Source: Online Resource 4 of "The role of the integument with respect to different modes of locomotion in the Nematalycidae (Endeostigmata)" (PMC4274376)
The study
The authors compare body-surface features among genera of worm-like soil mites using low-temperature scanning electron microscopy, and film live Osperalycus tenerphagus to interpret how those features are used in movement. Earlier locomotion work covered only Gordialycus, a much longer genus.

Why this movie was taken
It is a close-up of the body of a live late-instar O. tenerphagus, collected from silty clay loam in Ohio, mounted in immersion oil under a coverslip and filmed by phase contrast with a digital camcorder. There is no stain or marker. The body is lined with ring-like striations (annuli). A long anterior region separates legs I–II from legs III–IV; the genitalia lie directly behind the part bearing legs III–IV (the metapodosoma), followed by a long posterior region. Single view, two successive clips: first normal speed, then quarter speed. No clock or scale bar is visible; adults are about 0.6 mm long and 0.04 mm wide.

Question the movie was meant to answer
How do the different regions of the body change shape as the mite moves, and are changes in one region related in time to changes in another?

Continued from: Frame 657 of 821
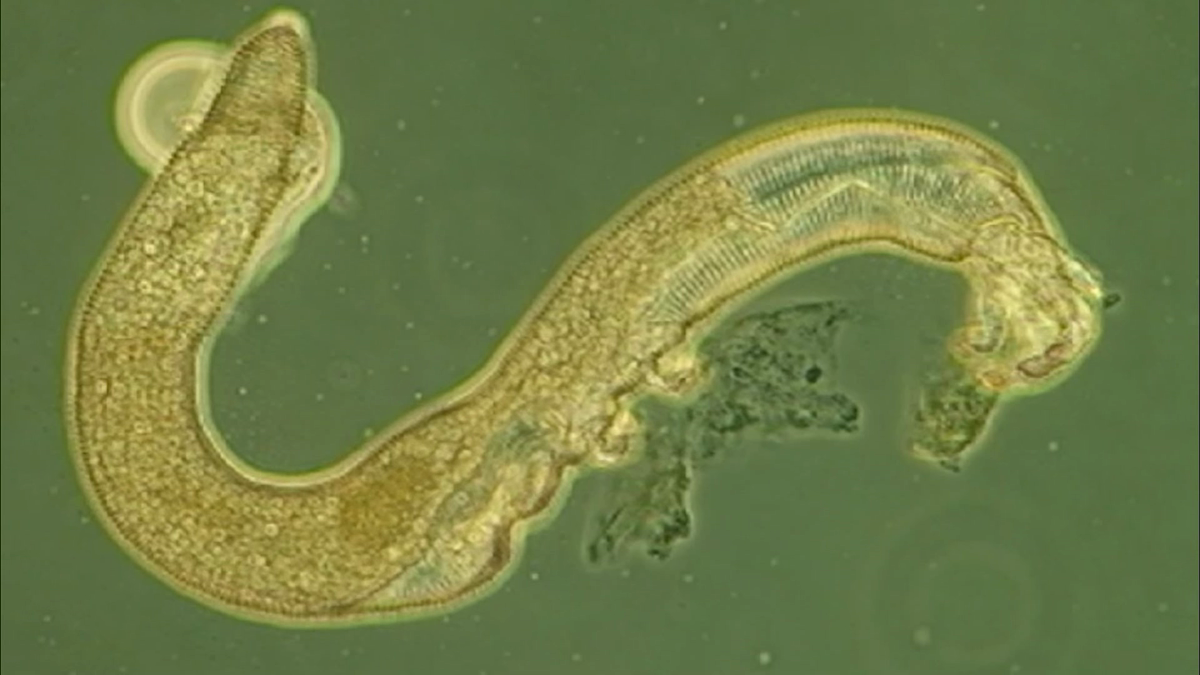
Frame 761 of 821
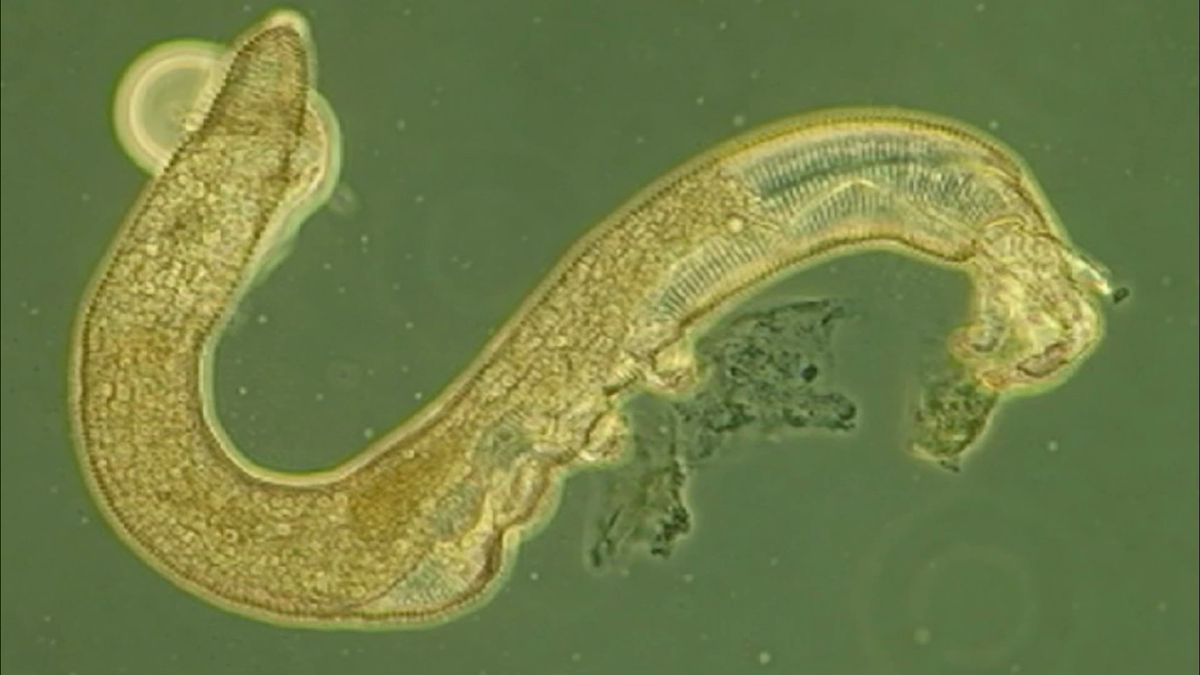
The mite completes its forward push and then holds it. Legs III stop slipping early in this stretch, while legs IV keep slipping tailward almost to its end and the dense patch edges forward and stretches along the dorsal side. The last shortening is therefore behind and between the legs and farther back, after the anterior region has stopped lengthening. The dorsal wall above the legs fills out from a shallow hollow to nearly straight. Movement dwindles to almost nothing, so longitudinal muscles around the metapodosoma are probably sustaining their contraction against the stretched anterior wall; a passive balance with the resisting mount could also hold it.

The anterior region gains little more. The droplet is almost still with granules packed around it, and the front end stops while the mouthparts stay in place. The posterior bend draws in slightly with the tail tip held. The regions thus come to rest in sequence, front first and middle last, the order in which they had passed the midpoint of their movement. The particle-bearing leg stays extended with no stroke. The push ends with shape change and no advance of the head.

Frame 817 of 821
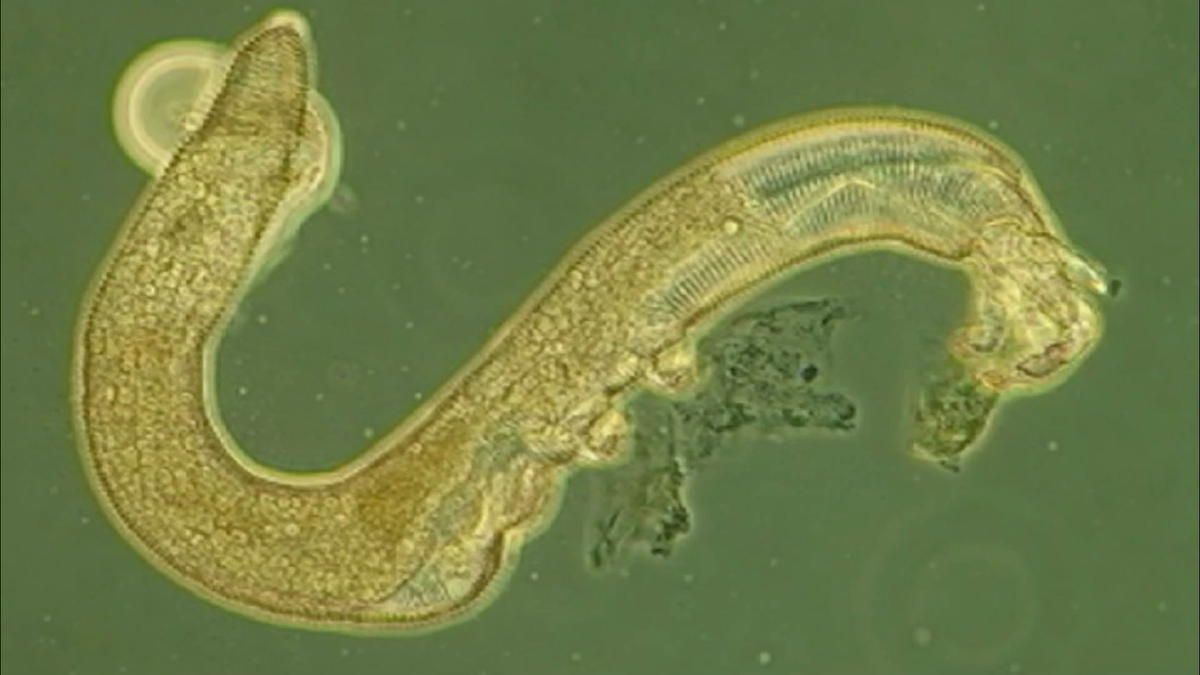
The mite is holding its push at its peak, and its anterior contents show the first faint sign of turning back. The droplet in the anterior base, the peak of the strand's kink and the particle-bearing leg tip all shift very slightly tailward, and the anterior front end draws back a trace. Meanwhile the dense patch still edges forward, and legs III–IV with their debris, the posterior bend and the tail tip scarcely move. The dorsal wall above the legs stays nearly straight and the ventral folds stay deep, so the metapodosoma has not visibly relaxed.

This is the same turning point from which the normal-speed clip went on to a full withdrawal, so the tiny backward shift is the real start of that return. Slow motion shows it beginning in front while the middle is still contracted. Slight recoil of stretched anterior cuticle, or contraction there, could therefore come before relaxation of the middle. The slow view ends here. Having shown one surge twice, the movie supports hydrostatic coupling between regions but does not test whether the surge repeats. The mouthparts gain no ground in this mount.

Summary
*Osperalycus tenerphagus* appears to move as a hydrostatic system, with trunk muscles acting through flexible, annulated cuticle on nearly incompressible contents. The normal-speed clip (frames 1–383) covers about one full cycle. It opens during a withdrawal, as contents creep tailward and the anterior region shortens (1–93). Contents then surge forward past legs III–IV into the anterior base, fastest near 131 (about 109–151). The anterior region lengthens by roughly 40% at nearly constant width, the posterior bend draws inward, and legs III–IV slip tailward (about 151–203). After a brief hold, contents withdraw at no more than about a third of the surge's peak speed, and the middle lengthens again (about 211–333).

The quarter-speed clip (385–821) is a slow replay of about frames 109–218, not a second surge. It shows the order of movement. The anterior front end and droplet pass their halfway points together (about 477–481), then the dense patch (513), legs III (553) and legs IV (631). Contraction behind the legs is the likeliest drive, but no muscle is seen. The mouthparts stay against debris throughout and gain no ground.

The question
The movie answers this partly: the coupling is clear, its cause is not. The regions mainly exchange length. As the anterior region lengthens, arches and fills (109–203), the trunk behind it shortens, and the distance from dense patch to legs IV falls by nearly half, partly because contents slide past the wall. The reverse follows (211–333). Widths change little, by a few percent over the legs, and the body's outline area stays constant within about 1%, as expected if volume is passed between regions. The coverslip may limit thickness and width. The return begins in front (about 211–217) while the middle is still short. Withdrawal is seen one and a half times but the surge only once, so its repeatability is untested. In the paper's companion movie on soil, the rear end stays nearly put while the front reaches ahead and is then drawn up; here both ends are held, so elongation becomes arching and leg backslip. Pressure, muscle activity and volume were not measured.

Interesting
1. Granular contents cover and uncover striated windows that stay near legs III–IV (53, 171, 293). Mobile tissue probably slides past wall-attached tissue. I am fairly confident of relative movement, less so of the tissues' identity. Tracking granules and annuli at several focal depths, plus sectioning, would test this.

2. A fine anterior strand kinks as contents approach (141, 151) and smooths as they withdraw (275). Its available span shrinks by about a quarter during the surge even though the anterior region lengthens, so it goes slack and cannot be pulling the contents. It may be an oesophagus with spare length; the identity is a guess. Electron microscopy or serial sections could identify it, and three-dimensional live imaging could measure its length.

3. A front leg strokes repeatedly during slow trunk phases (extended near 17, 53, 93, 295, 335 and 375), yet stays extended through the whole push and hold (about 125–215) and folds as contents start back (217–227). It extends again during the withdrawal (247–263), so pressure alone does not explain it. Its control may be partly independent, perhaps for probing, but not unrelated to the trunk cycle. Confidence is moderate. Filming mites in soil-like channels, tracking leg angle against trunk length, would test this.

